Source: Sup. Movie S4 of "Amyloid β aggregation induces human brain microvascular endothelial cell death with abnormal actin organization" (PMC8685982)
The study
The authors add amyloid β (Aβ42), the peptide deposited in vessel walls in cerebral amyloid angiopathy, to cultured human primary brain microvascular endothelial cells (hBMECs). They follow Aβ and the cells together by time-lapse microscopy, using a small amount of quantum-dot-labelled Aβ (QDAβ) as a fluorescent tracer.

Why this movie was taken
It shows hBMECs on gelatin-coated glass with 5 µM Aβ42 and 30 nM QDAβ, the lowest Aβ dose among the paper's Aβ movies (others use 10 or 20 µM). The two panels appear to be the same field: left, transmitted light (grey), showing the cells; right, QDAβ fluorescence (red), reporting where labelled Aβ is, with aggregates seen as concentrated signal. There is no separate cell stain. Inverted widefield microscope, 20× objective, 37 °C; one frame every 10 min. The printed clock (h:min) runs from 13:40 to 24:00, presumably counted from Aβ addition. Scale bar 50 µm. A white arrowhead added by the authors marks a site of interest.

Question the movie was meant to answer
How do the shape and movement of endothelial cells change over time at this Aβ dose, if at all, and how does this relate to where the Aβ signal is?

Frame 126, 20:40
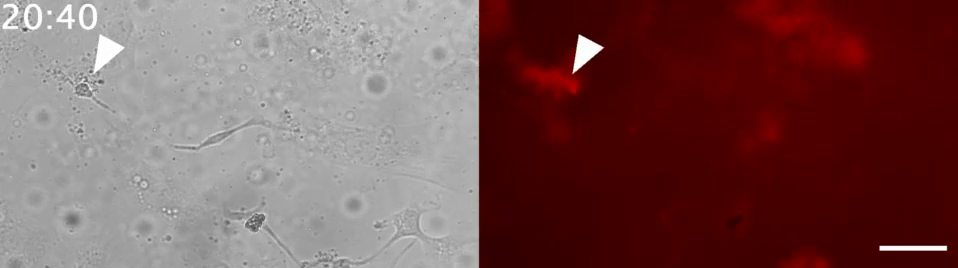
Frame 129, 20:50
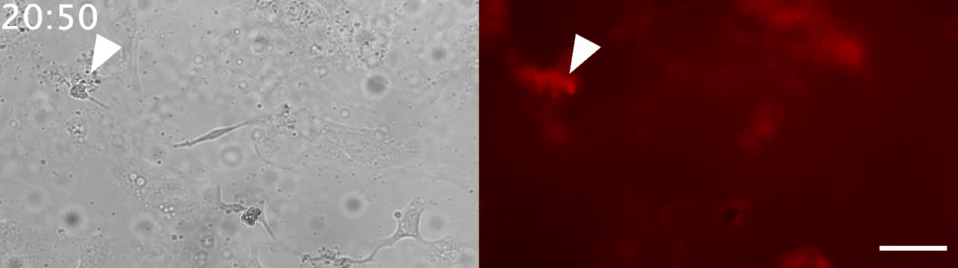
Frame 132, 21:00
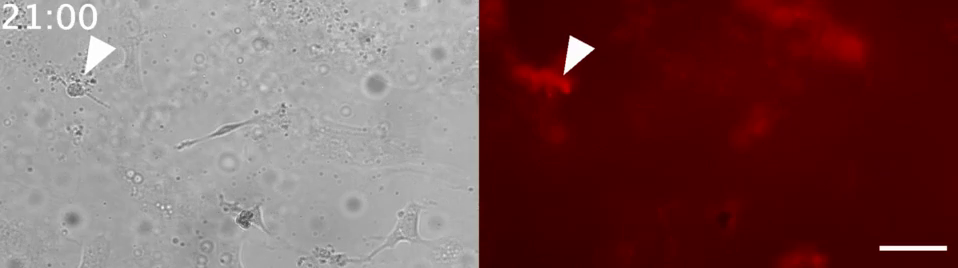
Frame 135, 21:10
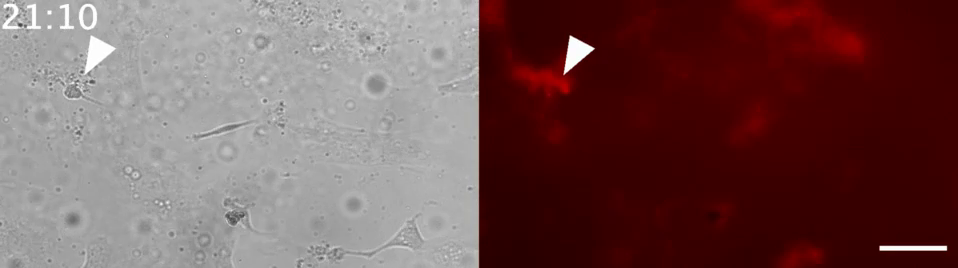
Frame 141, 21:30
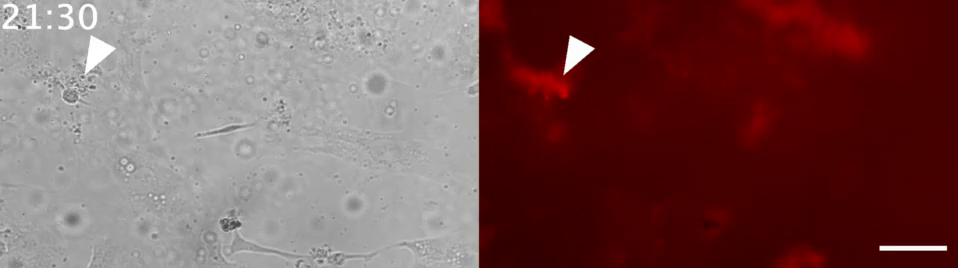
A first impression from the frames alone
The severed fragment reverses direction at about the time a faint Aβ strand to the upper-left haze fades. Seen: between roughly 20:20 and 21:30 a faint QDAβ streak runs from the upper-left end of the marked patch toward a haze at the corner, and the fragment creeps that way by about 10 µm. Between about 21:50 and 22:10 the corner haze fades and the streak is reduced to a stub. The fragment then moves the other way, toward the neighbouring three-armed cell, by about 25–30 µm by 23:40. Inference: the fragment may have been in a tug-of-war, held through an Aβ-coated tether on one side and later pulled by the neighbour. The notes treat only the later towing and do not explain the earlier opposite drift or the reversal.

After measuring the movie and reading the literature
Severed amyloid-coated cell fragment drifts, then reverses
In one movie, one amyloid-covered piece of a torn blood-vessel cell slid about 14 µm left and then about 31 µm back the other way, but the amyloid strand said to hold it is not clearly there, and the bright patch at its far end left the picture rather than fading.

What cannot be tested comes first: there is no membrane label, no cut and no raw stack, and there is one severed fragment in one movie. The movement is seen; every cause is inferred.

When an endothelial cell in this 5 µM Aβ movie tore in two, the piece left under the marked amyloid patch did not stay put. The patch was stationary from 20:00 to 20:20, moved about 14 µm left by 21:20, paused until about 21:40, then moved about 31 µm toward a neighbouring cell by 23:40; the rounded fragment moves with it. Nearby debris does not reverse and other objects move in other directions, so this is not the stage.

The proposed cause does not hold up well. The reader saw a strand to an upper-left haze fade as the fragment reversed. Inside the frame the haze grows brighter, from 44 to 66 counts, then climbs out of the top edge between 21:40 and 22:10. The 'stub' keeps its brightness. The gap was already near background before the reversal. Subtracting a haze-free copy of the patch leaves at most about 12 counts, comparable with haze spill-over in a control direction. In the reader's favour, that residual falls at 21:40, just before the reversal. The drift direction is weak evidence: 60° off the haze in image coordinates, but 34-50° relative to nearby debris.

A simpler account fits the first leg. Leftward drift begins in the interval in which the tether to the cell body parts, as expected if a rightward pull was lost. Against it, the drift is too even for pure recoil, and a corner cell may have pulled: haze and patch both move left before turning, with granular material between them. The second leg is best explained by the neighbour, whose thin sheet lay alongside and whose edges converge on the aggregate by 22:20. Against it, rightward motion starts 30-40 min before attachment is clear and pauses briefly at 22:10-22:20. Two of three distant aggregates also turn in x, with weak velocity correlation.

In S3 (10 µM), 2 of 2 tracked aggregates stay within 4 µm. The paper reports anchoring, rupture and death; Fig. 2B prints frames around the event but the movement is neither mentioned nor plotted. The nearest other paper opened, PMC7842913, reports failed rear release and fragmentation without amyloid.

Conclusion: a real, single two-way displacement, most likely tension release followed by towing; the fading strand is largely a field-of-view effect.

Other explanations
A. Tug-of-war through an Aβ strand to the corner haze (the first reader's idea), about 15%. For: a faint gap residual drops at 21:40, just before the haze moves up and the patch moves right; relative to one debris spot the drift is only about 34° off the haze. Against: haze spill-over of similar size, unchanged stub, haze leaves the field instead of fading, and leftward drift stops 20-30 min before the residual drops.
B. A second, corner cell carried both haze and patch, then left, about 20%. For: both shift left 20:20-21:20 (13 and 17 px) and the haze turns right about 21:40-21:50, no later than the patch; thin granular texture lies between them. Against: the haze is clipped by the frame, so its track is weak; no corner cell outline is resolved.
C. Field-wide sheet motion, about 8%. For: 2 of 3 distant fluorescent aggregates turn in x near 21:00-21:30 (mid-field +12, 0, +8 px; upper right +13, 0, +14 px; about 160 and 230 µm away). Against: the third (-5, 0, +15 px) does not turn; velocity correlations with the patch are 0.24, 0.43 and 0.03, with debris -0.06 and vacuoles -0.25.
D. Stage drift or editing artefact, about 2%: different objects move in different directions at the same time.

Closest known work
Nearest opened: PMC8685982 (source, read in full): same fragment and its severing. PMC7842913 (opened, passages): BepC-expressing cells fail to release their rear, drag tails, elongate and fragment; no amyloid, and no fragment later moved by a neighbour in the passages read. Left as new: only the later two-way displacement of one fragment. Abstract only: PMC5655426 (Aβ42 fibrils coat neurites, which bead and fragment; neurons, no towing); PMC3422298 (aggregation involves transport by migrating cells; no amyloid); PMC2794548 (QDAβ method); PMC8527836 (α-synuclein cargo passed between microglia; transfer, not mechanical tethering). Ten searches were not used up; the seven run found no severed amyloid-coated fragment reversing direction.

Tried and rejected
Stage drift (objects move in different directions). Haze fading or bleaching (peak rises until it exits). Streak shrinkage (stub brightness constant from 21:10). Failed or uninformative: block matching was dominated by fixed dots; a check crashed, redone as 13; S3 coordinates mis-scaled in a check, redone as 35; dust template in a check tracked poorly; right-edge falloff in a check failed in several frames (edge 0) and was ignored. Background varies 56-73 counts between time points and the panels are compressed, so counts of a few units and the haze outline are not trusted.

